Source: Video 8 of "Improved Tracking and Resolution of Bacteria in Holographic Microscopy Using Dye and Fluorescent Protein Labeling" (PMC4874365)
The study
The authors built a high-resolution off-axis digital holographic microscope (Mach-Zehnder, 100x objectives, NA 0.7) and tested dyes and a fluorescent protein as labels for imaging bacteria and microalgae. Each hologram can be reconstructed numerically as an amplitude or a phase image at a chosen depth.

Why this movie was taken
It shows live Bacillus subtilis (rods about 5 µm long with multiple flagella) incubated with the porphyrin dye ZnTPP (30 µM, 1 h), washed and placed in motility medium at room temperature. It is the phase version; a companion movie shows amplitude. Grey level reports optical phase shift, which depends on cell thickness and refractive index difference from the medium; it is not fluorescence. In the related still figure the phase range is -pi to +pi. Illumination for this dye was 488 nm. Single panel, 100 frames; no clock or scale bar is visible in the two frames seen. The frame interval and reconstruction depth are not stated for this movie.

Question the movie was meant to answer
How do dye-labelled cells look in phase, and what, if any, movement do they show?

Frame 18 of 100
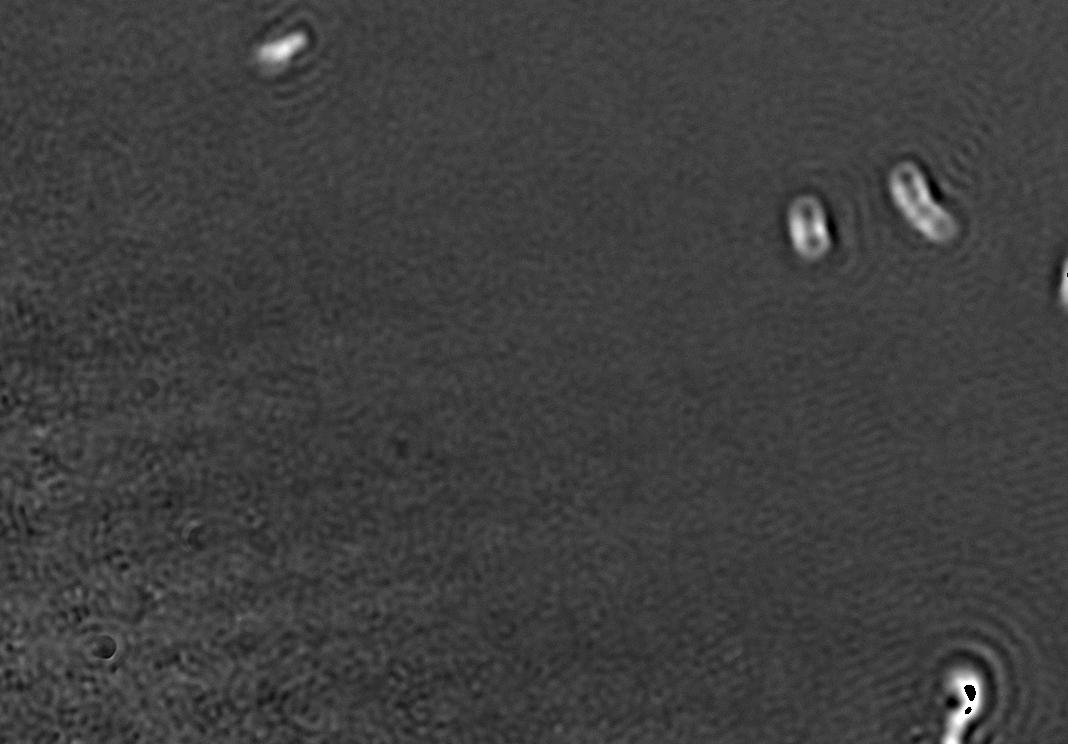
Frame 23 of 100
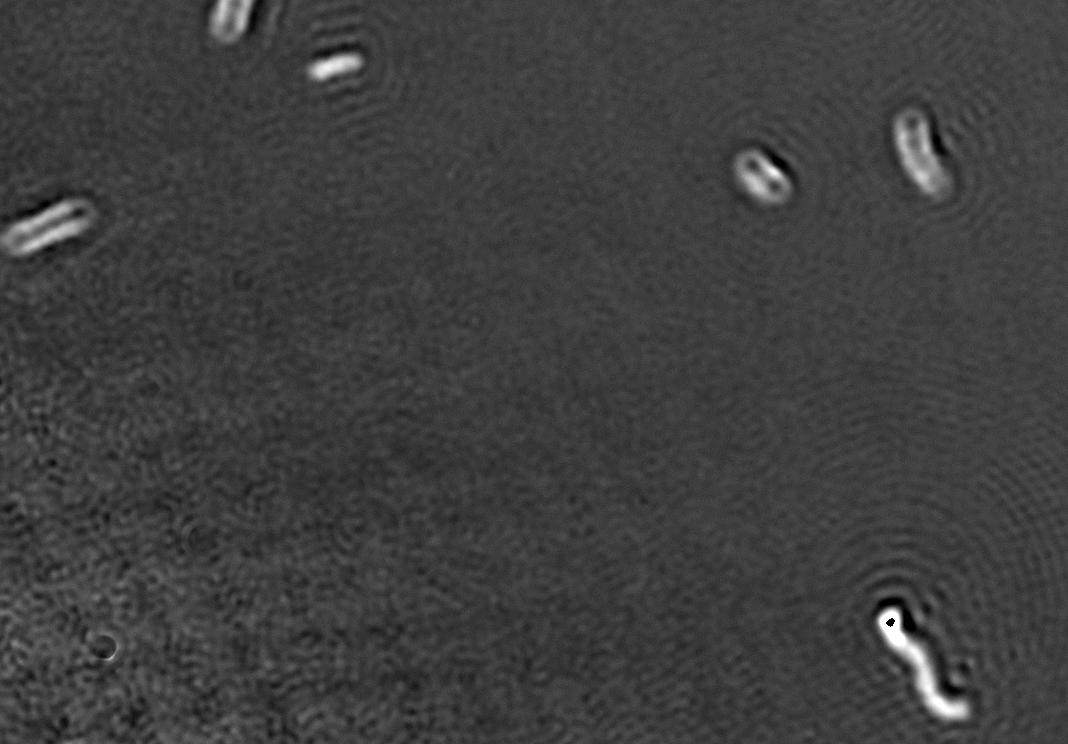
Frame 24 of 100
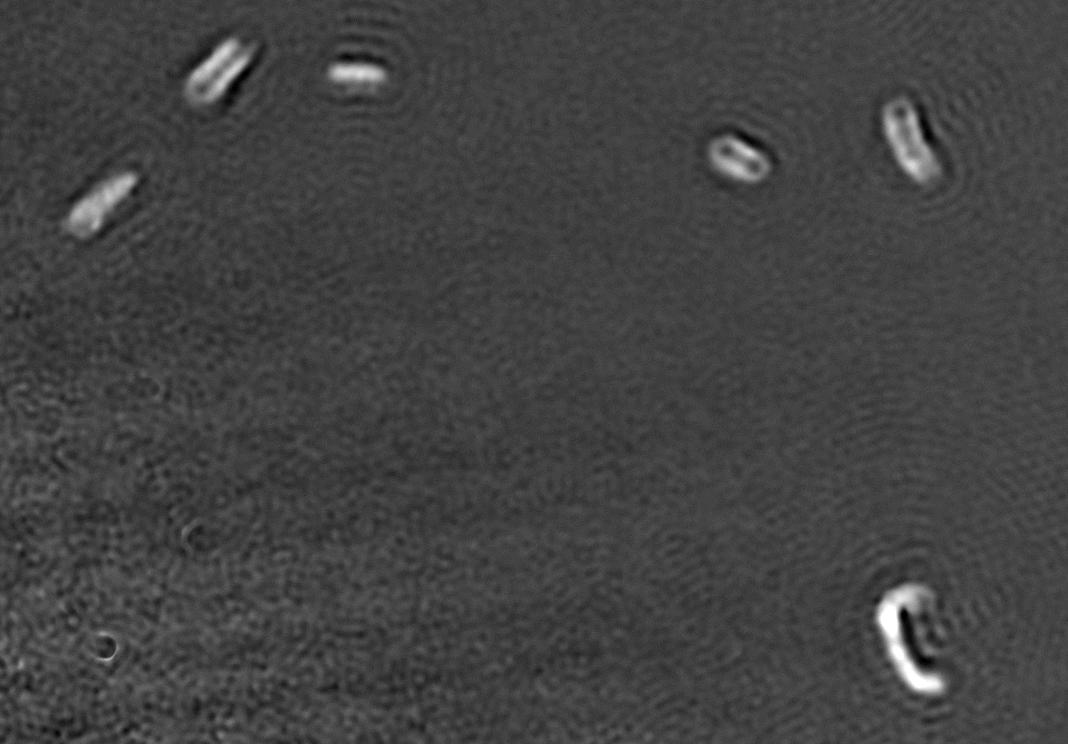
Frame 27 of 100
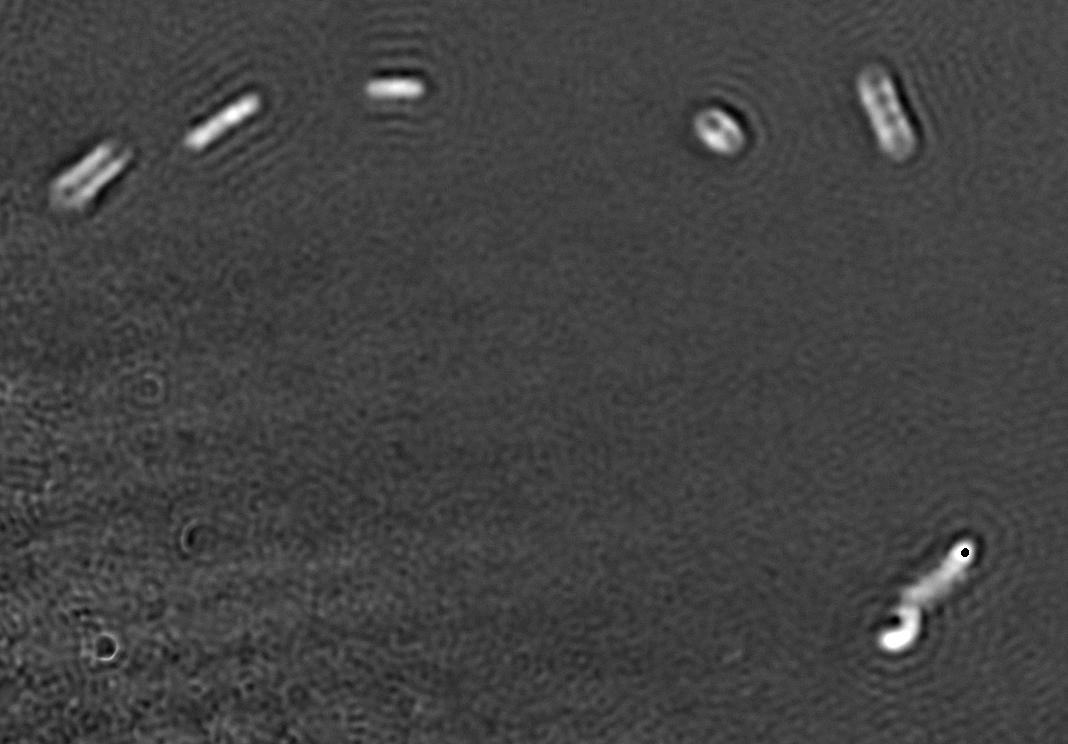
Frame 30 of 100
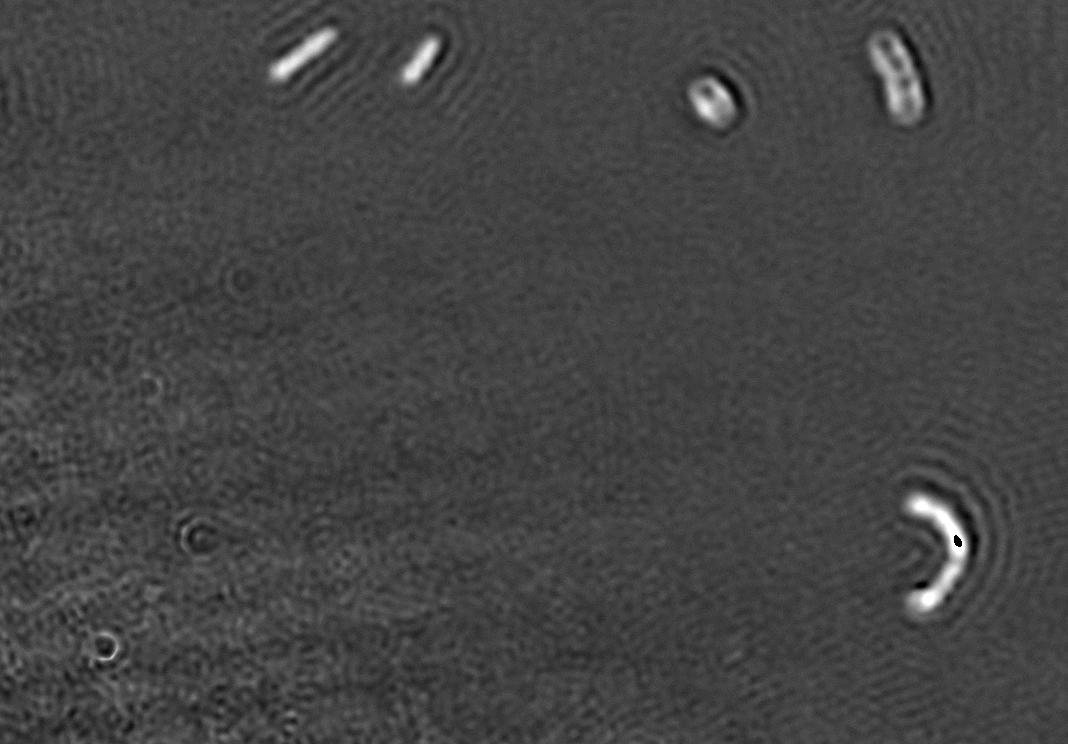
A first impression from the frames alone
The long swimmer's shape cycle repeats about every 11 movie frames, in one fixed order. Matching shapes recur: the upper-hook form at frames 18, 29, 40 and 51; the lower-hook form at 32, 43 and 54; the C open to the right at 24, 35, 47 and 57. The order stays the same throughout: C, S slanting one way, reversed C, S slanting the other way, C. A fixed cycle that never runs backward is what a rigid helical body turning in one sense would project. Random bending at joints between daughters would not be expected to give this repeat. The notes compared half-turns but did not use this clock over three to four turns. It implies no lasting reversal of roll over the interval. A helical body that swims could also add thrust of its own, as known for helical bacteria, but that is inference. Repeated frames mean 11 frames is not 11 distinct time points, and the long cell may still be a chain locked into a helical shape.

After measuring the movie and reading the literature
One bent bacterium rolls like a rigid body
One long, bent Bacillus cell (1 cell, 1 recording) turns in one sense about once every 11 movie frames as it swims, so its changing outlines are views of one nearly stiff bent shape, which need not be a corkscrew.

What remains untested comes first: this is one cell in one recording, no faster movie exists here, the original holograms and a membrane stain are unavailable, and bent swimmers in Video 5 were not tracked. Roll sense, handedness and generality are therefore open.

A bacterium pushed by rotating flagella must turn its body the other way, and a bent cell makes that turning visible. The long swimmer on the right of Video 8 shows it. After removing repeated frames (73 distinct of 100), its outline passes through C, S, reversed C, opposite S and back, about every 11 playback frames.

One rigid 3D curve turning at constant rate fits 24 distinct frames with 4.8 px error and a period of 11.02 frames; a fixed outline leaves 18.2, and 25 shuffled orders never get below 13.8. Roll freed around that fit advances the same way at 23 of 23 steps over three turns. The clock is imperfect: single turns fit at 10.0, 12.4 and 9.6 frames, four frames miss by 7 px or more, and fits without a shared clock give erratic roll.

The strongest support is independent. Video 7 is the amplitude version of the same recording. Depth predicted from phase outlines follows brightness along the body in 23 of 24 frames, and head-to-tail slopes agree at rho 0.90. The cell turns in depth. Shapes learned on two turns predict the third in all three cases.

"Helical" is not established. A flat arc tilted about 36 degrees to its roll axis fits as well as a uniform helix (5.24 against 5.17 px). But mild S outlines cannot come from a flat arc of one-signed curvature, and a free, nearly flat curve does better than both (4.78). An irregular bend is the likeliest shape. A drag estimate puts any push from body shape at 0.8-0.9 um per turn, sign unknown, against about 8.4 um travelled.

Aliasing is not ruled out. Uneven capture with regular phase, and a rough torque-to-thrust estimate using recalled E. coli values, argue against it. A second bent cell in Video 7 shows no regular cycle.

The paper reports only normal motility. Precession of Bacillus-like cells is known from simulation, with mean angles of 21 and 42 degrees (PMC7940165), and body counter-rotation in Campylobacter (PMC7332011). What is left is one well-measured case of ordinary body rolling; that flagella drive it is inferred.

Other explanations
1. Uniformly helical body (reader's reading). For: accounts for S outlines better than an arc. Against: gains only 0.07 px over a flat arc, no clear gain on held-out turns, worse than the arc in most C frames, torsion of the free curve changes sign. About 0.3.
2. Flexing in the image plane (wave or loose joint). For: could mimic outlines; residuals of 4-5 px (about 0.2 um) leave room for small bending. Against: depth cue flips between head and tail with the predicted roll; fixed shape predicts held-out turns. About 0.05 as main cause.
3. Stroboscopic aliasing (true rate about 6.4 Hz in the opposite sense, or 8.2 Hz). Decisive test, faster capture, cannot be run. Against it: uneven repeat gaps (uniform capture misses playback slots by up to 1.18 frames where rounding gives 0.5) with regular phase, if playback slots follow true capture time; drag estimate of torque/thrust 1.6 um at 0.9 Hz, 11-14 um at the aliases, 3.7 um for E. coli numbers recalled, not read. The 0.9 Hz value is itself 2.3 times below that reference. About 0.1.
4. Repeated frames or phase wrapping. Rejected: repeats removed, cycle also seen in amplitude.
5. Thrust from body shape. Drag estimate 0.8-0.9 um per turn, sign unknown, against 8.4 um travelled; the flat arc gives as much as the helix. At most minor, untested.

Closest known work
Nearest opened: PMC7940165 (passages read). Simulated elongated B. subtilis-like cells wobble, defined as precession of the body's major axis around the swimming direction; mean angle 21 deg (one or two bundles), 42 deg (other). Same: oblique body precessing around the swimming axis. Different: simulation, straight body. Left as new: one real bent cell, with shape and depth followed over three turns.
PMC7332011 (passages read): the helical Campylobacter body counter-rotates; handedness measured. Different: a genuinely helical species.
PMC10866024 (opening only): primer stating that cell bodies counter-rotate.
PMC3310797 (abstract only): curved, untwisted H. pylori mutants swim at normal velocity in viscous solutions.
PMC5308837 (abstract only): chiral shape and directional swimming in trypanosomes.
Nine searches of titles and abstracts found no paper with this exact case; absence there is weak evidence.

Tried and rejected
Per-frame fits with free roll and tilt and no shared clock: erratic roll (sd 91 deg), both signs of step, helix 2.52 and arc 2.61 px not separable; not usable as a clock, and not evidence for one.
Curve in a plane containing the roll axis: 9.6 px, but the test was too narrow; a tilted plane fits at about 5.2.
Straight rod 9.75 px, rejected; V-bend 5.62 px, not excluded.
Lag check of depth: quarter turn about 0, half turn about -0.8, two whole turns 0.84, equal to zero lag 0.83, as a periodic signal must give; it fixes phase, not turn number, and the global sign was free.
Second bent cell in Video7: bow one-signed (-24 to -1 and back to -24), no regular cycle; rocking and joint bending not separated.
Handedness and roll sense: not recoverable, depth sign not stated.
Tracking of Video5: not done before calls ran out.

